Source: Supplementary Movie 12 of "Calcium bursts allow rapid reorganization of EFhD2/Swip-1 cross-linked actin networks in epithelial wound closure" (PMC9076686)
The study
The authors examine how Swip-1, an actin-binding protein with calcium-binding EF-hands, acts in cell migration and in epithelial wound closure. For wounding, they use a UV laser to destroy a single large larval epidermal cell in the abdominal epidermis of living Drosophila pupae, about 18 h after puparium formation (APF), and film the surrounding single-layered epithelium.

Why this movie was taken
It is part of the description of the single-cell wound model. The pupa is wild type and expresses the red calcium indicator RCaMP1 (mRuby-based, brighter when intracellular calcium rises) under the broadly active da-Gal4 driver. There is one greyscale panel, filmed by spinning disk microscopy on the dorsal abdomen. Images were taken every 250 ms. The printed clock runs from -2.75 s to 72.00 s, with laser ablation at 0 s. No mark in the first or last frame shows which cell was targeted. Scale bar 25 µm.

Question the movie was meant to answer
Does intracellular calcium in the epidermis change after a single cell is ablated, and if so when, where and for how long?

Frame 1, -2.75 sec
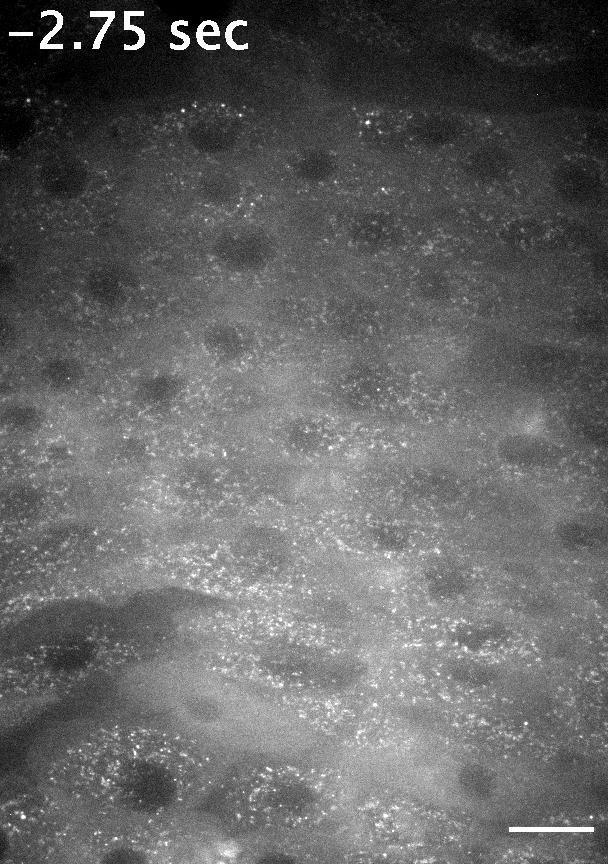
This is the abdominal epidermis of a living pupa, a single sheet of large, flat larval epidermal cells that acts as a barrier until adult histoblasts replace it. These cells are polyploid, which fits the broad nuclei, about 15 µm across and tens of micrometres apart. The nuclei look dark because RCaMP1 sits mainly in the cytoplasm.

Resting cells keep cytosolic calcium very low by pumping it out of the cell and into the ER, so a steep gradient stands ready across both membranes. The laser will destroy one cell and test whether its neighbours use that gradient as a damage signal. In other wounded epithelia, calcium enters through torn membranes, passes through gap junctions, and is released from the ER by IP3 when damage cues activate receptors.

The sheet now appears to be at rest: diffuse RCaMP1 signal fills the cytoplasm at a modest level, with no focus of high calcium and no wound. Cells differ in brightness, including a dim area beside a brighter cell, probably through expression, thickness or focus; one frame cannot exclude different resting calcium. The puncta clustered around many nuclei are probably indicator held in lysosomes or other vesicles, not calcium sparks. Cell borders are barely resolved.

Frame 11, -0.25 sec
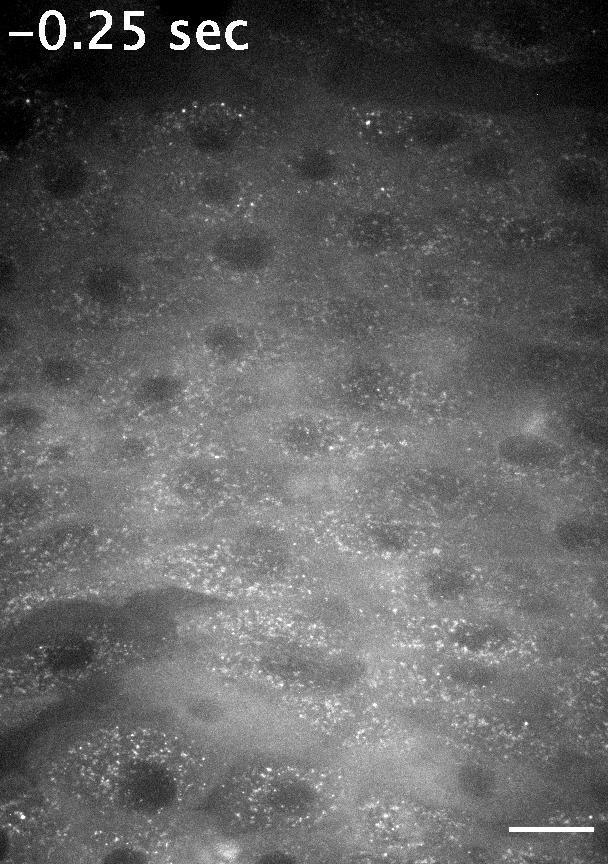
The epidermis stays at rest through the last 2.5 s before ablation: no cell flashes, and no wave of RCaMP1 signal crosses the sheet. Influx, pumping and ER uptake are therefore probably in balance, and this gives a quiet baseline. Any rise after the laser fires can be attributed to the wound rather than to ongoing spontaneous activity, although 2.5 s is too short to rule out rare or slow calcium oscillations. The whole sheet already loses about 4% of its signal, evenly, which is most simply indicator bleaching; later falls must be judged against it.

The perinuclear puncta keep nearly the same positions and brightness throughout. Local calcium release events usually fade within a fraction of a second, so this persistence strengthens the reading that the puncta are indicator held in vesicles. The dim and bright cells also keep their contrast, so the differences between them are not passing calcium transients. Expression, thickness or focus remain the likelier causes, but stable differences in resting calcium are still possible.

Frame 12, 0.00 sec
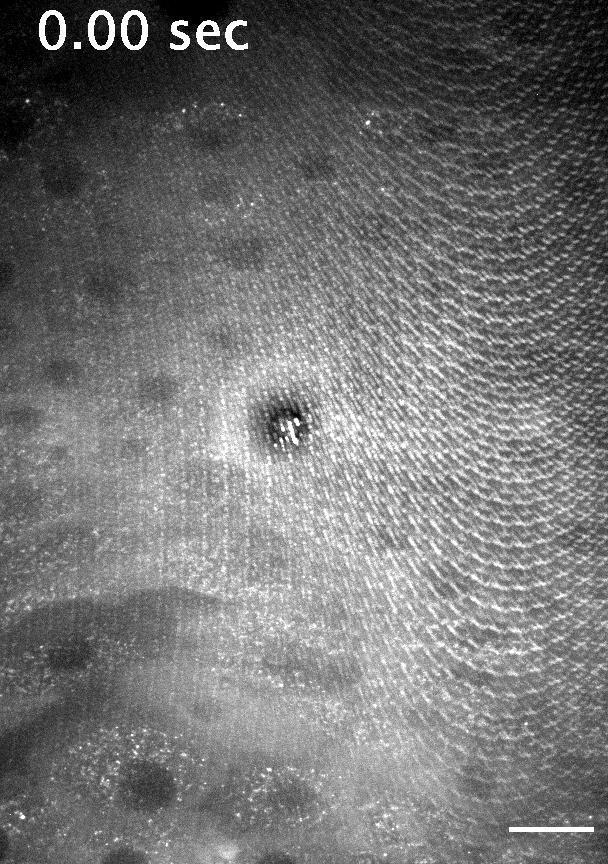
The laser has now hit one larval epidermal cell, at or beside its nucleus in the middle of the sheet, which answers which cell was targeted. A spot about 15–20 µm across has lost its RCaMP1 signal within one 250 ms interval, where puncta and cytoplasm were visible before. Pulsed UV light probably vaporised material there and formed a short-lived cavitation bubble, tearing membranes and spilling or bleaching the indicator. The loss is therefore damage, not a fall in calcium.

A diffuse halo surrounds the spot. Calcium could already be entering torn cytoplasm from the extracellular fluid, but laser light leaking through the spinning disk makes the curved stripes and the glints in the spot, and could make this halo too, so no calcium rise can be claimed yet. Away from the stripes, cells keep their dark nuclei and resting signal, so no response has visibly reached them.

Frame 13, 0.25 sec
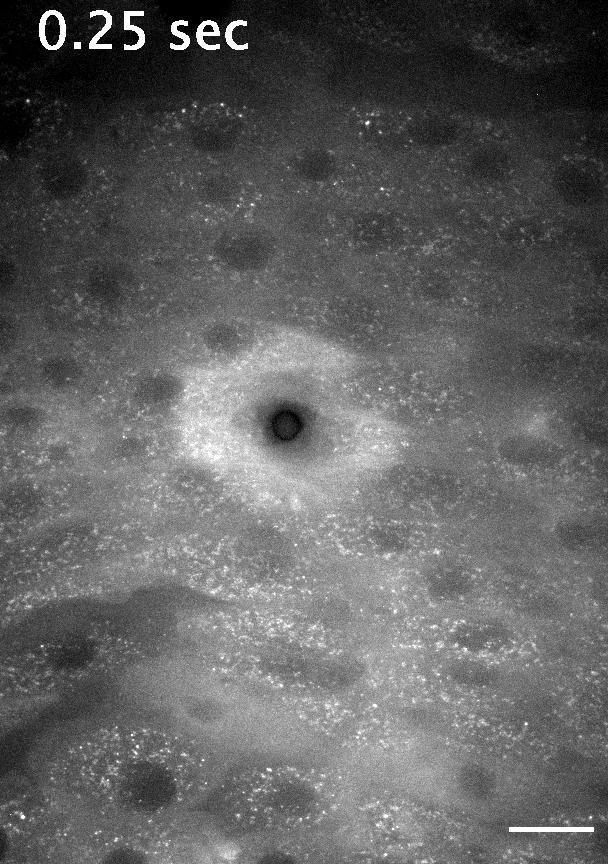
Cytosolic calcium is now raised around the damage, probably in several cells at once. The laser stripes have gone, but a bright RCaMP1 zone remains, so at least this part of the earlier halo was a real calcium signal. The zone spans about 70 by 55 µm, surrounds the damage on all sides and has an angular edge with separate nuclei at or outside its margin. It therefore probably takes in parts of the direct neighbours as well as what is left of the target, although cell borders are still hard to resolve.

Calcium diffusing from one point would probably cover only 10–15 µm in 250 ms. The wider rise suggests entry over much of several cell surfaces, perhaps through microtears made by the expanding cavitation bubble, which in the fly notum let calcium into cells within about 10 ms (PMC8476025). Fast ER release could contribute.

The round dark core is probably a residual gas bubble or a hole, and the dimmer rim around it cytoplasm that lost indicator. Beyond the bright zone, cells keep dark nuclei and modest signal, so no wave has clearly spread.

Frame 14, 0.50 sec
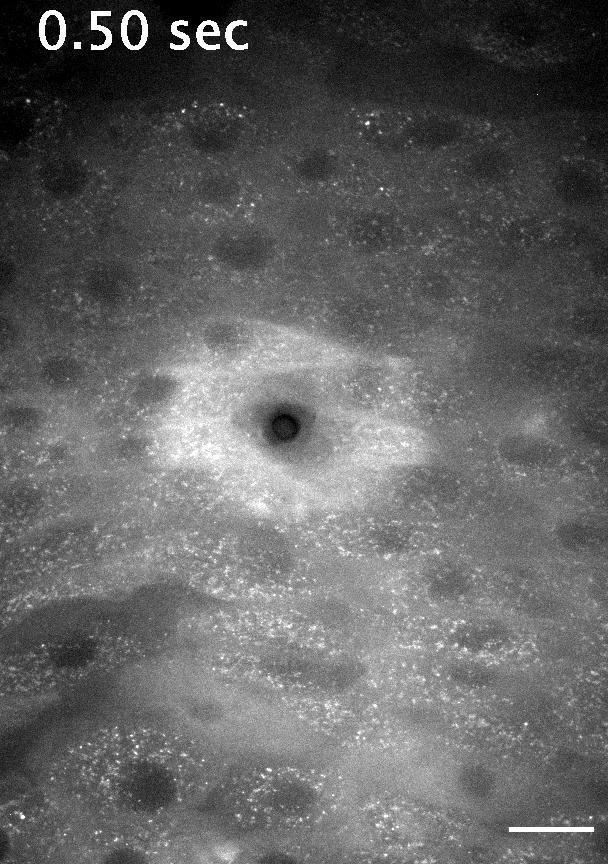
Raised calcium now reaches farther into the neighbours. The bright RCaMP1 zone has widened from about 70 to 85 µm along its long axis but by only a few micrometres across it, and it now reaches around neighbouring nuclei that lay outside or at its margin. One cell is unlikely to hold several well-separated nuclei, so the response is clearly multicellular.

The front moved roughly 8–10 µm on each side in 250 ms, about 30–40 µm/s. Buffered calcium diffusing alone would probably lag behind this. Gap-junction flow of calcium or IP3, with ER release, could carry it, as could continued entry through tears in neighbours; the frames do not separate these. The uneven advance and straight-edged sectors suggest that calcium is filling cells bounded by junctions, rather than spreading through open fluid.

The dark core has shrunk slightly, as a dissolving gas bubble would, while the dim rim persists. More distant cells still show resting signal.

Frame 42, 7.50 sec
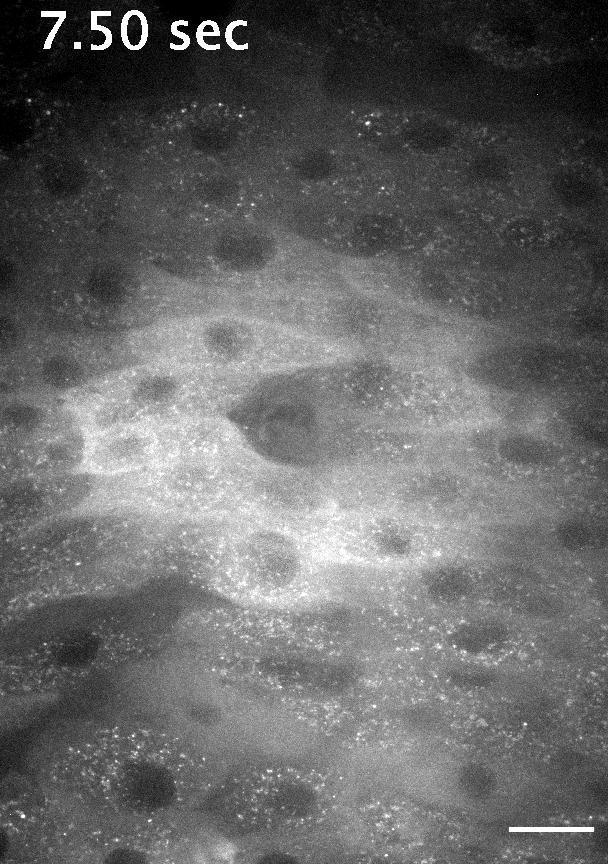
Calcium is spreading through the sheet cell by cell, in two steps. The first ring of neighbours largely filled by about 1.75 s, out to sharp borders, and the front nearly stalled from about 3.5 to 6 s. During this pause some cells just outside rose by only 10–20%. The cell below the wound then followed its neighbour, which brightened by 6.25 s; by 7.5 s it had lit up throughout, as had cells above the wound. Raised RCaMP1 signal now spans about 150 by 115 µm.

A pause followed by whole-cell ignition argues against tears or simple diffusion for this second step. Weak early rises fit calcium or IP3 leaking through gap junctions until ER release is triggered. A slower extracellular cue is as plausible: in the fly notum, a gap-junction expansion is followed by an independent second response, attributed to proteases and receptors (PMC8476025).

Most first neighbours stay high, but one directly below the wound has lost about half its rise, perhaps by pumping.

The bubble vanished by about 2.75 s, leaving a dim, pointed area outlined by bright neighbours, probably the ablated cell drained of indicator.

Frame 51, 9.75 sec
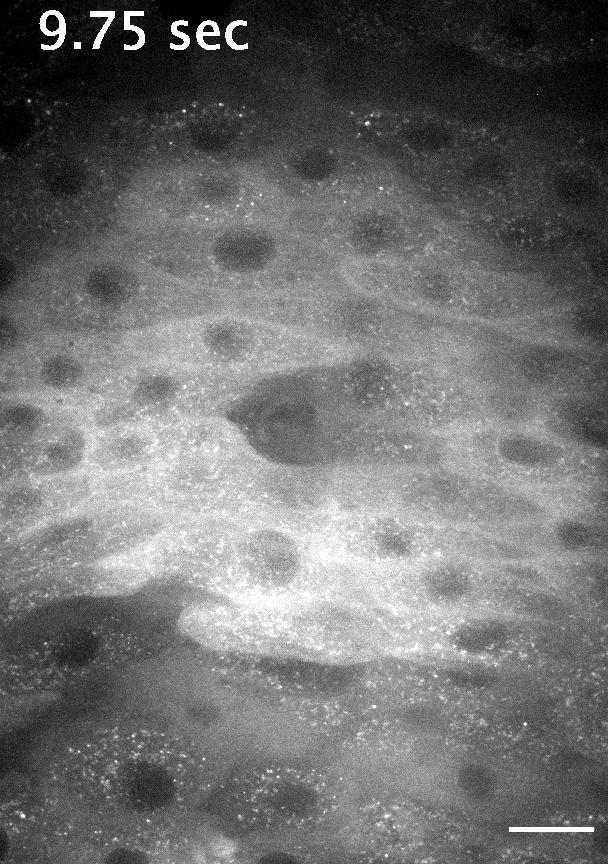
The calcium wave is now recruiting a wider ring of intact cells. Raised RCaMP1 signal has grown from about 115 to 160 µm from its upper to its lower limit and reaches both sides of the field. Above the wound the front gained some 25 µm, averaging about 10 µm/s. Below it, advance is more stepwise: one cell stayed dim until about 8.5 s, brightened first where it touches a lit neighbour, then filled to a sharp, rounded border within about a second.

Entry at a contact followed by a fast sweep fits messenger crossing gap junctions and triggering ER release, probably through IP3 receptors that calcium itself sensitises. An extracellular cue spreading outward remains possible, but the dim cell beside this newly lit one has not clearly responded despite its proximity. It may be weakly coupled, below threshold or simply reached later.

Inner neighbours remain raised, so clearance still lags behind supply, while the drained target stays dim.

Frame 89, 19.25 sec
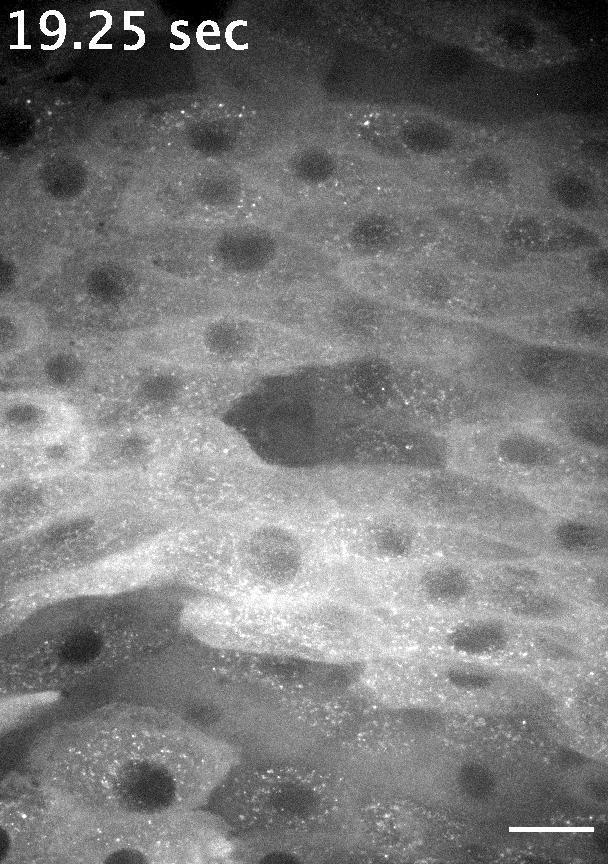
The calcium wave has almost run through the visible sheet, still moving cell by cell. Above the wound, it filled a row out to its far borders between 11.25 and 12.75 s, crossed into a cell beyond by 13–15 s, and lit a further cell by 19 s. Below, cells on one side filled by about 14.5 s. The dim cell that seemed to resist rose by about 35–60% between 11.5 and 16 s, so its dimness reflects little indicator or poor focus, not silence.

From 16 s a large cell below ignited, then a pointed neighbour by 17.25 s and another cell by 18 s. The large cell lit first at its end bordering cells that stay silent, and the rise swept across it in about a second. Messenger may have crossed those cells without triggering release, or an extracellular cue may have reached it; a route outside the focal plane is also possible.

Inner neighbours look dimmer, but silent cells lost a similar fraction, so this is mostly bleaching and calcium stays high.

The drained area now extends to a sharp border, about 70 µm long. It may be one long target, or the target plus a damaged neighbour.

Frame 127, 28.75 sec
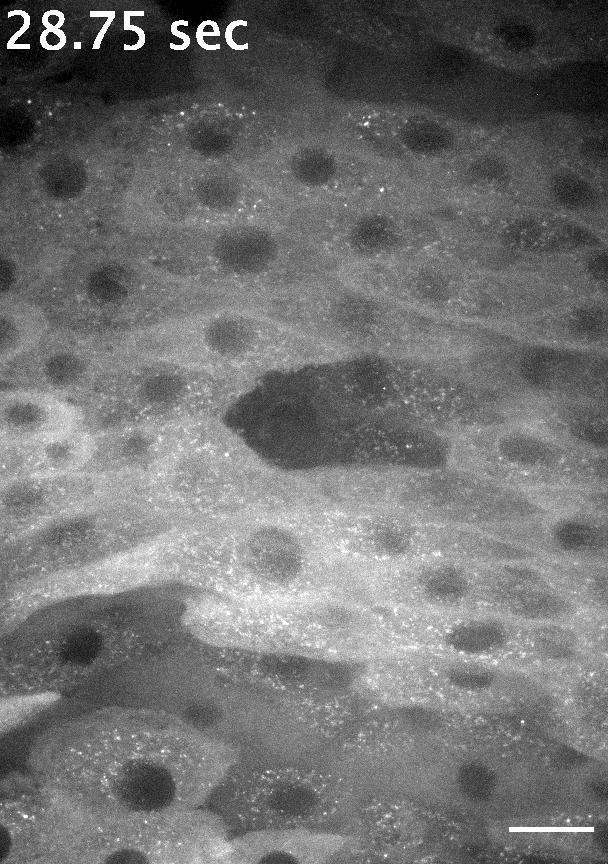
The epidermis has stopped recruiting cells and now holds a calcium plateau. Signal falls gradually everywhere, but since about 20 s responding cells have lost only about 7%, against about 6% in cells that never responded. The decline is therefore mostly bleaching, and calcium in most responders has hardly changed. Such a plateau needs continued release or influx to balance pumping, perhaps sustained IP3 or store-operated entry, though a nearly saturated indicator could hide slow changes.

One more cell, beside the isolated large responder, lit by about 21 s. This suggests that the outlying cells have their own local relay, while a band of cells between them and the main zone still does not respond.

The darkest part of the damaged area and its lower arm fall more than bleaching explains, so soluble indicator probably keeps leaking through torn membrane. Their puncta persist, as expected if they are vesicle-held. The upper part contains a second nucleus-like body, and most of it has only declined toward its level before wounding, so it is probably a damaged neighbour rather than the target. The outline has not narrowed: closure has not visibly begun.

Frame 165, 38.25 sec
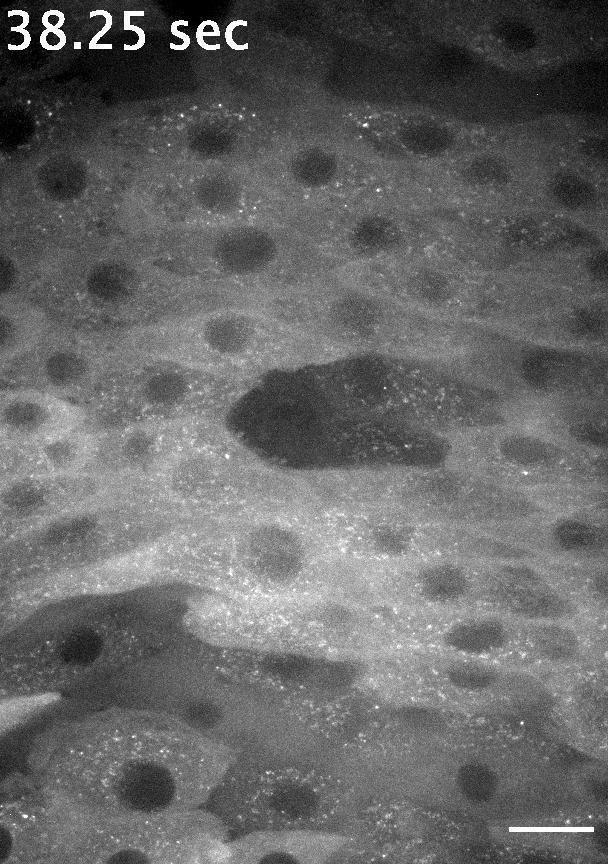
The epidermis keeps its calcium plateau: no new cell ignites, and there is no second pulse. RCaMP1 signal drops by about 11% in the responding cells and 9% in cells that never responded, so bleaching still explains most of it. Calcium around the wound is unchanged, while the outermost cells above the wound and the high cell at the sheet's side have eased by only a few percent. Cells below the wound look brightest partly because they were bright before wounding. Supply therefore still nearly matches removal by SERCA and plasma-membrane pumps.

In the damaged area, a faint dim arm now reaches roughly 10 µm farther on the side away from the ablation site. It belongs to the part with the second nucleus, and its signal has fallen back toward its level before wounding rather than below it. A torn neighbour that has cleared calcium or slowly lost indicator would look like this.

The rounded end has not advanced measurably, while the upper border bulges outward by about 1 µm. Within 40 s, calcium signalling has clearly run ahead of any visible repair movement.

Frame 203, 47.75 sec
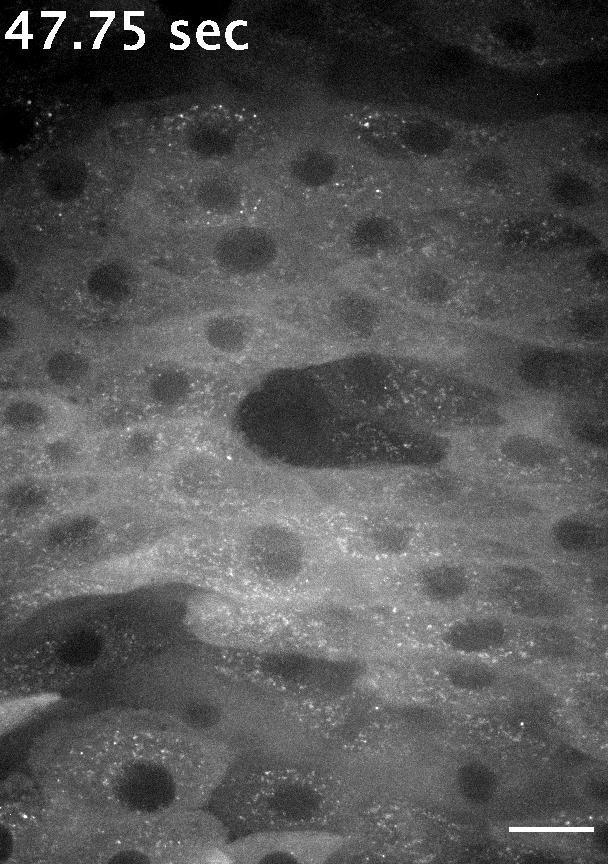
The epidermis now begins to clear calcium, starting at its outer edge. RCaMP1 signal falls faster in responding cells than bleaching in silent cells explains (about 17% against 11%). The outermost cells above the wound lead, passing half-recovery at about 43–44 s, and the high cell at the sheet's side drops toward its neighbours. Cells around the wound still hold nearly their full rise. Pumps probably now exceed supply at the periphery, where messenger would fade first.

The damaged area is changing shape. Its rounded end, at the ablation site, has crept inward by about 1.5–2 µm and its ragged edge looks smoother. The nearest nuclei beyond that end shifted the same way by about 0.5 µm, continuing a drift under way by 29 s. The cell just above the wound has moved the opposite way since then, about 1 µm away from the opening, while the far end stayed put, so this is not stage drift. Such rounding fits relaxation of tension around a collapsed cell at least as well as active closure. Actomyosin contraction, which calcium promotes in other wounded epithelia, could still contribute.

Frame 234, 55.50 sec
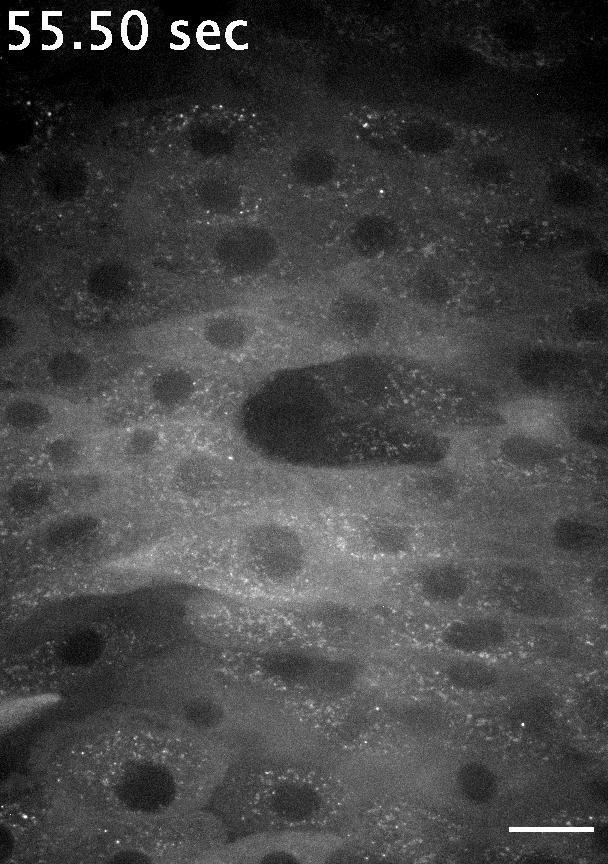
The epidermis is recovering quickly, from the outside inward. In the main zone, outer responders more than 75 µm from the wound, about 50% above resting level at 48 s, have fallen to about 15%, far beyond the bleaching seen in silent cells. Cells within 50 µm remain about 40% up, although several lit first. Calcium therefore stays up longest near the damage, probably because messenger or influx continues there while pumps restore the periphery. The isolated cells below, lit last, are an exception: the large one is fading, but its pointed neighbour stays bright.

One place runs against this trend: from about 53 s, a patch roughly 15 µm across brightens beside the tapering end of the drained area. This is probably a local second release or entry in a neighbour, and it has not spread.

The rounded end has moved in by another 2–3 µm, while nuclei beyond it followed by only about 0.3 µm. The edge itself is therefore reshaping more than the cells behind it are travelling. Advance of the neighbour's margin or retraction of the collapsing cell would both do this.

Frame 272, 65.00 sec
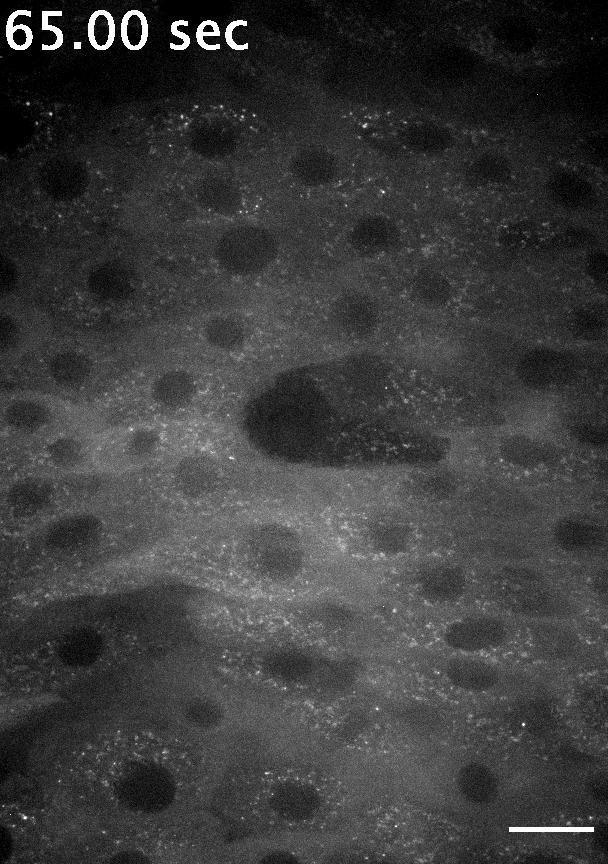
The outlying responders have now almost finished clearing calcium, while some cells around the wound still hold it. The pointed neighbour of the isolated large cell, sharply bright at 55.5 s, has faded into its surroundings, and the large cell's borders are barely distinguishable. Silent cells beside them lost only about 9%, so pumping rather than bleaching alone must drive most of this drop. The cell above the wound fell sharply from about 60 s, the cells below fall more slowly, and those beside the rounded end still stand some 50–60% above rest.

The patch beside the tapering end of the wound dimmed from about 57 s and was nearly gone by 62 s. A local rise lasting under 10 s and not spreading fits a brief puff of release or entry that stayed below the threshold for a new wave. On the opposite side, a small cell now stands out because its surroundings fell faster; its own signal shows no second rise.

The rounded end advanced only about 1 µm, and nuclei near it moved even less. The inward movement has slowed, as decaying recoil would; sustained closure is not yet shown.

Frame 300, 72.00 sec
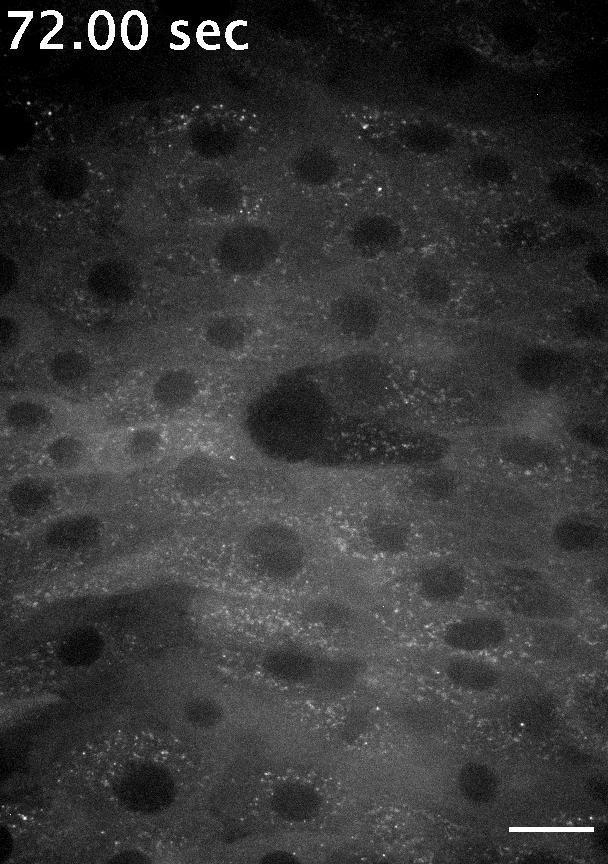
The epidermis ends the movie still clearing calcium, with no new ignition and no second wave. Over these 7 s the RCaMP1 signal falls most clearly in the cells below the wound, from about 40% to 20–25% above rest in the larger one. The cells beside the rounded end have hardly recovered and stay roughly 50–60% up, so calcium there probably outlasts the movie. Supply, perhaps through damaged membrane or lingering messenger, still matches their pumps. The periphery is close to rest once bleaching is allowed for.

The drained area stays open, its vesicle-like puncta still in place. Its rounded end moved in by about 1 µm at most along its middle, so closure remains unproven.

Overall, one cell's destruction raised calcium within 0.25 s and recruited several rows of neighbours over about 20 s. Most responding cells then held calcium until about 40–45 s and lost it within some 10–20 s, the outer ones generally before those at the wound. This long transient could prime actomyosin for repair, as proposed in other epithelia, but this movie does not test that.

